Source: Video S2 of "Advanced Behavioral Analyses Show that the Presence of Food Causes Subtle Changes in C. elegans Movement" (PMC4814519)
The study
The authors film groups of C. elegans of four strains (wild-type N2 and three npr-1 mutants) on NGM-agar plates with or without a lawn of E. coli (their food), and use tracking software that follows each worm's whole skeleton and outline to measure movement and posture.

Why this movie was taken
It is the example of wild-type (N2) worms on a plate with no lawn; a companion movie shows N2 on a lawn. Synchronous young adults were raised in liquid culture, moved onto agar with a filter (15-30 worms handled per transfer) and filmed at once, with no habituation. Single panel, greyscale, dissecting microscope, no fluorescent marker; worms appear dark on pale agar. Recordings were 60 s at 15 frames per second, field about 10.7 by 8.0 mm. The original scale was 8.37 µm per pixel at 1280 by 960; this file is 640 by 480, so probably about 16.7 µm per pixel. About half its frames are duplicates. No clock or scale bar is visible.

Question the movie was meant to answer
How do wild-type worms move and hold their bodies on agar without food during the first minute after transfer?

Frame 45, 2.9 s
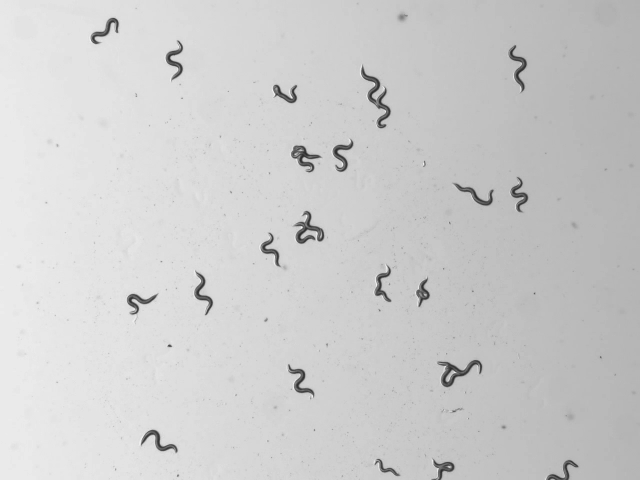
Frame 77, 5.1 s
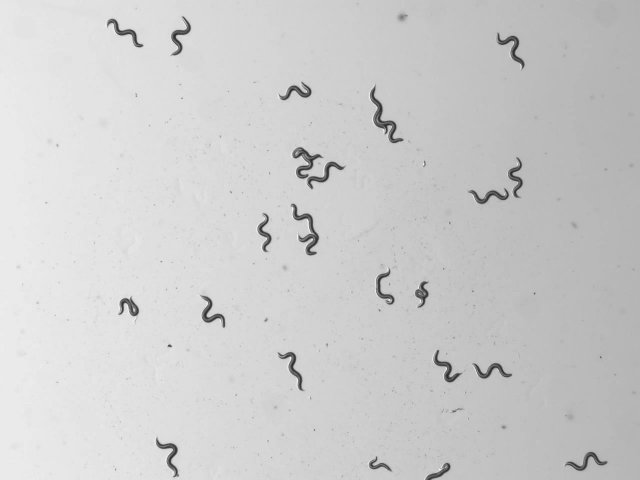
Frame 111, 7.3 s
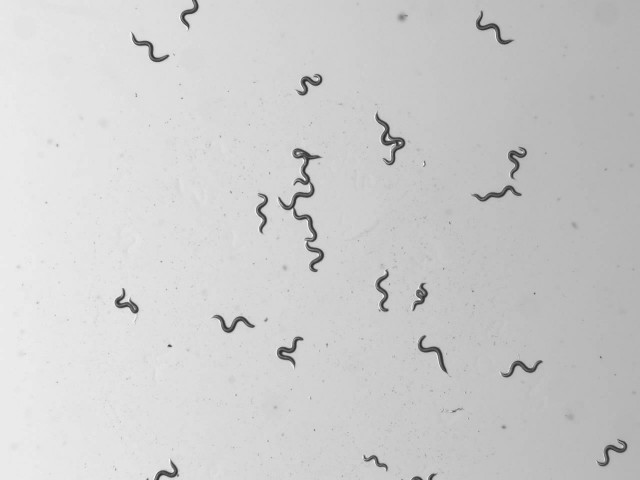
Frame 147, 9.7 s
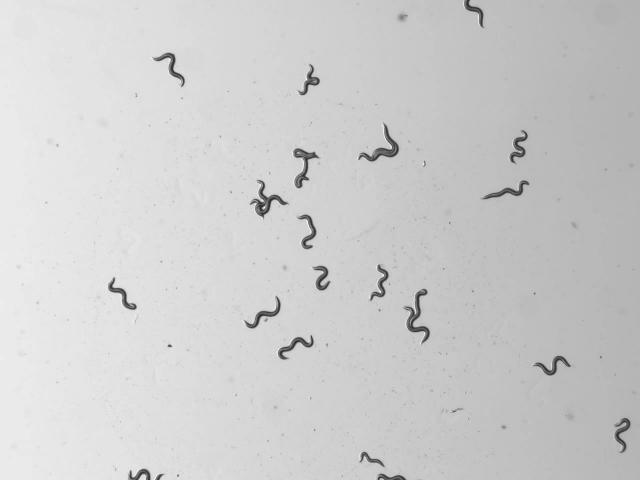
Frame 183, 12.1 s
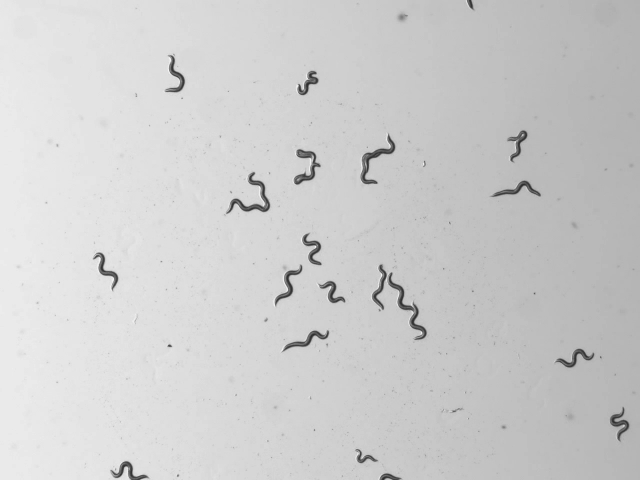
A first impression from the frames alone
Two wild-type worms appear to travel joined for about 24 s over more than two body lengths. The pair touch from about 1 s and appear in contact in every sheet to about 25.7 s, while moving from the upper field to the centre. They lie flank to flank with matched bends and travel at about 170 µm/s near 23 s. This contact rivals the 26-50 s pair that the summary called the longest, and could be longer still if they stay together inside the central group until about 37 s. They kept travelling together through a collision with a third worm. N2 is the strain expected to aggregate least, and there is no food here. Capillary coupling is the simplest cause, but coordinated travel is more than a passing collision.

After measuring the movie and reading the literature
Two worms crawl joined for half a minute
In one film of wild-type worms on bare agar, one pair bumped together, slid into line and crawled in contact for about 31 seconds and three body lengths; a holding water film is the likeliest cause but was not tested.

What was not tested comes first: no adhesion model, wetness series or mutant could be run, so the cause is inferred. What is seen is one pair on one plate.

At 0.8 s a wild-type worm runs its head into the flank of another. The two form one object to frame 245, and again for frames 293-391, by segmentation. Between, a third worm collides, passes and leaves; by eye the same two remain. After another worm joins, I followed the pair by eye to the first gap at frame 481-483, 32 s. Contact was thus unbroken for about 31 s, 22.3 s of it segmented; they part finally near 39 s. Up to frame 391 they moved 3.1 mm, about three body lengths, at 70-184 µm/s by stage, within the ordinary range for this strain.

Matched bends are only part of the story. The worms begin staggered and slide along and across each other; combined length falls from 103 to about 60 pixels. They lie fully side by side mainly at frames 293-345.

This is unusual on its own plate: 1 of 12 clean two-worm contacts travelled, and the other 11 moved 0.37 mm or less. On the lawn plate 0 of 21 contacts lasted beyond 12.0 s. With one plate each, no food effect is claimed. Overlaid, non-interacting single tracks reach 31 s in 0.04% of 8,148 events, and 15.5 s with 1.9 mm in 0.01%; with the freer-running lawn tracks the latter is 0.05%. Independent crawling is therefore unlikely, though the pair was chosen after the fact and the ghosts mostly meander.

The likeliest account, about 65%, is mechanical: collision, alignment, and water-film attraction while both keep crawling forward. The animals had just left liquid, and film adhesion and collision-alignment are published ideas, although the group that modelled adhesion did not use it in its results. Against it, most contacts here did not travel, so sticking alone is not enough; compatible heading must matter too. Active following (15%), track following (10%) and chance (10%) remain.

The source paper does not discuss pairing. Figure 1B appears to show this pair unremarked, Figure 3 plots speed only, and Table S1 permits 50 overlap frames. Figure 2, definitions by its caption, was not opened. The finding is a clear single example of a known kind, not a new behaviour.

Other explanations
(1) Chance co-travel without interaction, about 10%. For: long contacts happen in ghosts (>=15.5 s in 3.8%); aligned starts last longer (24 s survival 0.027, not corrected for length bias); ghosts from the lawn movie's freer-running tracks reach >=15.5 s with >=1.9 mm in 0.05% of 9,489 events, raw 0.18%, up to 2.73 mm. Against: still rare, and bodies conform.
(2) Active following by touch or chemical cue, about 15%. For: both keep one heading through a turn (frames 95-160) and after a third worm collided; most other contacts did not travel. Against: the rear worm slides past and across rather than holding station. No sensory test exists here.
(3) Furrow or wet-track following as main cause, about 10%. For: the rear worm enters along the front worm's body. Against: their best-registered phase is side by side; no furrow resolved on this plate, while tracks are plain on the lawn plate.
(4) False contact or identity swap: rejected for the segmented 22.3 s; elsewhere rests on tracing by eye.

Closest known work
PMC6522220 (Ding 2019; opened for passages), nearest opened: short-range attraction through a liquid film between worms, citing Gart 2011, not expected to differ between N2 and npr-1; included as an optional model term, which they found unrealistic for aggregation and did not use in their results. Same: proposed mechanism, N2. Differs: groups on food.
PMC12665682 (2025 review; opened for passages): describes Sugi 2019 (alignment after collision plus surface tension gives worm networks) and Yuan 2014 (close swimmers synchronise gait). Same: collide, align, stick. Differs: large populations or swimming.
Sugi 2019, Yuan 2014 (PMC4024909) and Gart 2011 were not opened. PMC7202895: abstract only.
Left as new: one timed example of a single travelling pair of N2 adults off food. Not opening Sugi and Gart means even that may be in print.

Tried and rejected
Chance crossing: tested with ghosts; insufficient, but lawn-track ghosts come nearer (see rivals). The first ghost run over-weighted long contacts; a check corrects this. Partner exchange: checked by eye through frames 245-293; same pair. Food effect: survival at 4 s is 0.75 off food (12 events, 6 censored) versus 0.23 on food (21 events, 3 censored); one plate each and event merging not handled, so no claim. Undulation phase and sliding speed per skeleton: not measurable while bodies are fused. Adhesion simulation: not run.

